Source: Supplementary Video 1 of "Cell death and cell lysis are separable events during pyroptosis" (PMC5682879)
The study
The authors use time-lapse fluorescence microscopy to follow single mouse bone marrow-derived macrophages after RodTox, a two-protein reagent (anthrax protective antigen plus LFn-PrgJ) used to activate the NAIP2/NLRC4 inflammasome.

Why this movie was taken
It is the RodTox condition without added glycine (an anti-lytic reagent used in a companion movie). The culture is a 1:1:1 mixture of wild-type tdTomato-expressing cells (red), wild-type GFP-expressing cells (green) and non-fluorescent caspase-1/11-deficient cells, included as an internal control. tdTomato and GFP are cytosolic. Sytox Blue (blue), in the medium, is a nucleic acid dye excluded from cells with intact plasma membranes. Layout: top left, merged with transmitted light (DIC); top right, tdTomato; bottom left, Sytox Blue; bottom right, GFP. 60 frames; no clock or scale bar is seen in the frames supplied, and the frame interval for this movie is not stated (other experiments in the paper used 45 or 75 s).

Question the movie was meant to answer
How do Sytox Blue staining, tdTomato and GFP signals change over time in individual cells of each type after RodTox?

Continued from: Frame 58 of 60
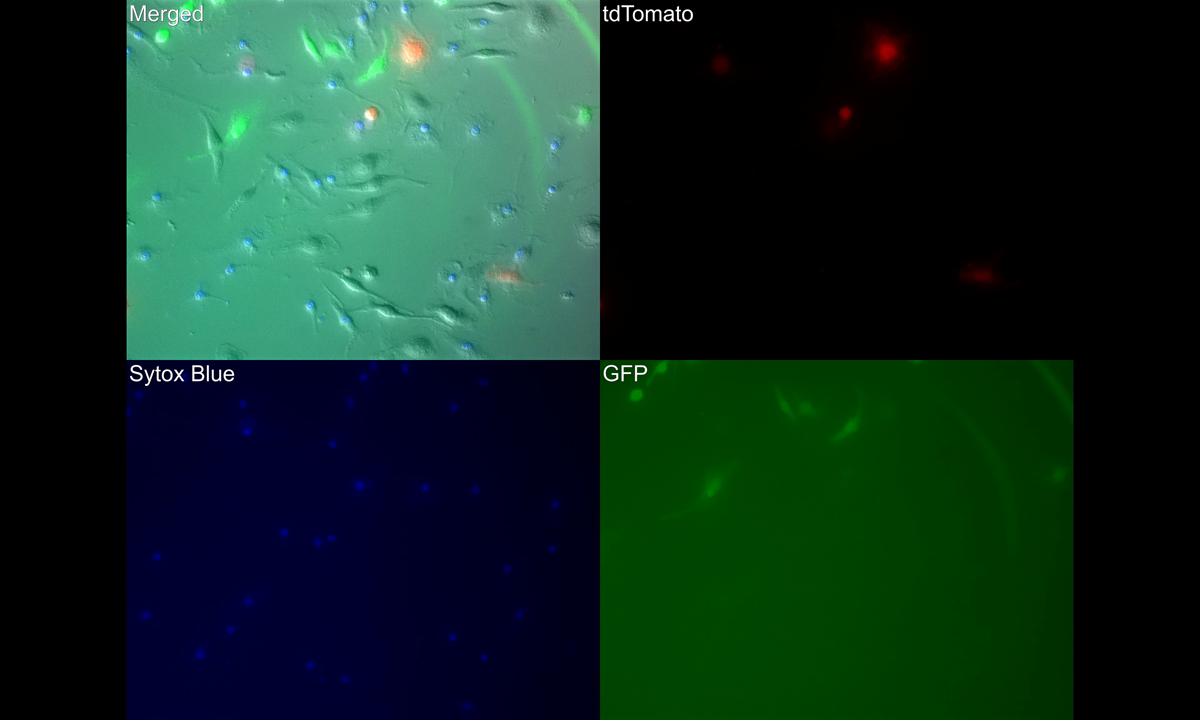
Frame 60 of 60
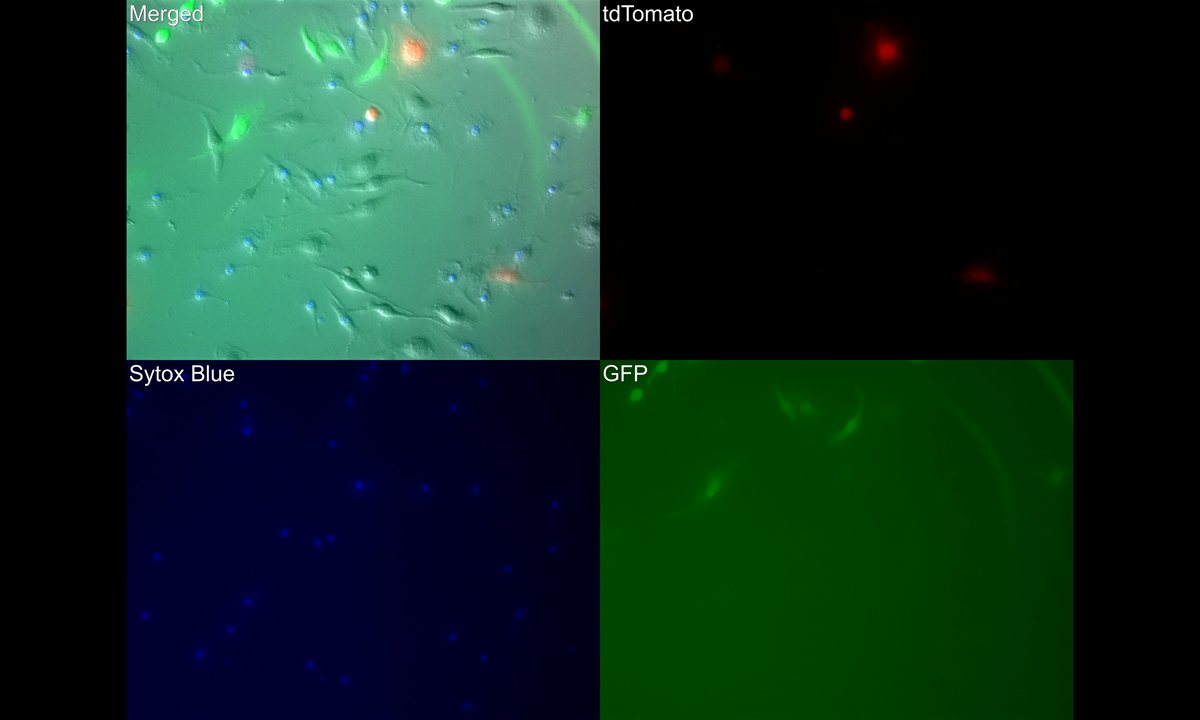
The last macrophage to rupture finishes emptying: the larger cell of the central pair falls to a trace of tdTomato at frame 59 and has lost nearly all of it by frame 60, while its nucleus stays Sytox-positive in an attached remnant. Its small, round partner remains full and excludes dye two frames later, further evidence against immediate contact-driven lysis. No new nucleus clearly admits Sytox. The ballooned tdTomato body at upper left keeps fading toward a ghost, so even this slowest leaker has lost most of its protein.

The movie ends with a few labelled cells still holding protein, including the brightest tdTomato cell, part of the upper GFP cluster and the formerly lumpy GFP cell. Given the late deaths, these may be delayed rather than resistant.

Across the wild-type cells that could be followed, dye entry preceded protein loss every time, by about two to eleven frames in most and far longer in two that ballooned, consistent with gasdermin D pores preceding rupture. Clearly separate, originally unlabelled cells remain spread and Sytox-negative, so this lysis probably requires caspase-1/11 rather than general toxicity.

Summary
RodTox delivers PrgJ to the cytosol; from other work, NAIP2/NLRC4 then activates caspase-1, which cleaves gasdermin D into membrane pores. At frame 1, nearly all macrophages exclude Sytox and labelled cells hold their protein. By frame 3, the first wild-type cells admit Sytox while still full; by frame 5, two have lost most of their protein. Failure spreads unsynchronised through both wild-type populations: of 29 labelled cells followed, about 20 admit dye by frame 11, three more by frame 23 and six from about frames 33-34 onward. Some cells drain over several frames, while others empty within one or two. The large GFP cell, permeable from about frame 11, drains mainly over frames 20-23. Some permeable cells swell into rounded, protein-filled balloons; one tdTomato balloon leaks slowly to the end. Motile cells become still around the time dye enters. After the lull, further cells fail, including the central star-shaped tdTomato cell (dye by 44-45, drained by 50), the motile GFP cell (dye 49-51, empty by 53) and the last tdTomato cell (53-60). Emptied bodies mostly stay attached. A few labelled cells still hold protein at frame 60, and clearly separate, originally unlabelled cells remain spread and Sytox-negative.

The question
The movie answers this clearly for order and partly for mechanism. In every followed wild-type cell of both labels, nuclear Sytox appears first and persists, then tdTomato or GFP falls, usually to a trace. The usual delay to half loss is two to eleven frames, about six at the median. Frames 3-5, 23-26, 44-50 and 53-59 show this best. Not every wild-type cell loses its protein. Clearly separate, originally unlabelled cells stay Sytox-negative through frame 60, so death probably requires caspase-1/11; without a cytosolic marker, their protein retention cannot be read. Overlapping cells and emptied wild-type cells limit counting. This movie alone cannot separate pore leakage from rupture. In the glycine companion, many cells become Sytox-positive, rounded balloons that keep tdTomato, so dye entry and protein loss can be uncoupled.

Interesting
1. The delay from dye entry to protein loss varies at least fivefold between cells in one field. Membrane repair or rupture machinery could set it. The variation is clear; its cause is a guess. Single-cell timing with ESCRT-III inhibition or NINJ1 loss would test this.

2. One tdTomato spindle admits dye at about frame 9, balloons beside its stained nucleus, and then loses more than four-fifths of its signal over some forty frames, while the brightest tdTomato cell fades far less. It resembles the glycine-treated cells, and in other work NINJ1-deficient macrophages balloon the same way (PMC9754625). It may have pores but little rupture; the swelling and leak are clear, the cause is a guess. Confocal imaging with a membrane dye and a NINJ1 clustering reporter would test it.

3. Wild-type cells fail in an early burst and again after a lull, and some move until just before dye entry, then stop. Loss of motility near permeabilization suggests the cell is functionally dead before its protein escapes; an ATP or mitochondrial potential reporter would test that. Touching partners can stay intact, which argues against immediate contact spread. Uneven LFn-PrgJ delivery or inflammasome thresholds could explain the late failures. Two true waves are uncertain with few cells. Labelled LFn-PrgJ, a caspase-1 reporter and more fields would test it.

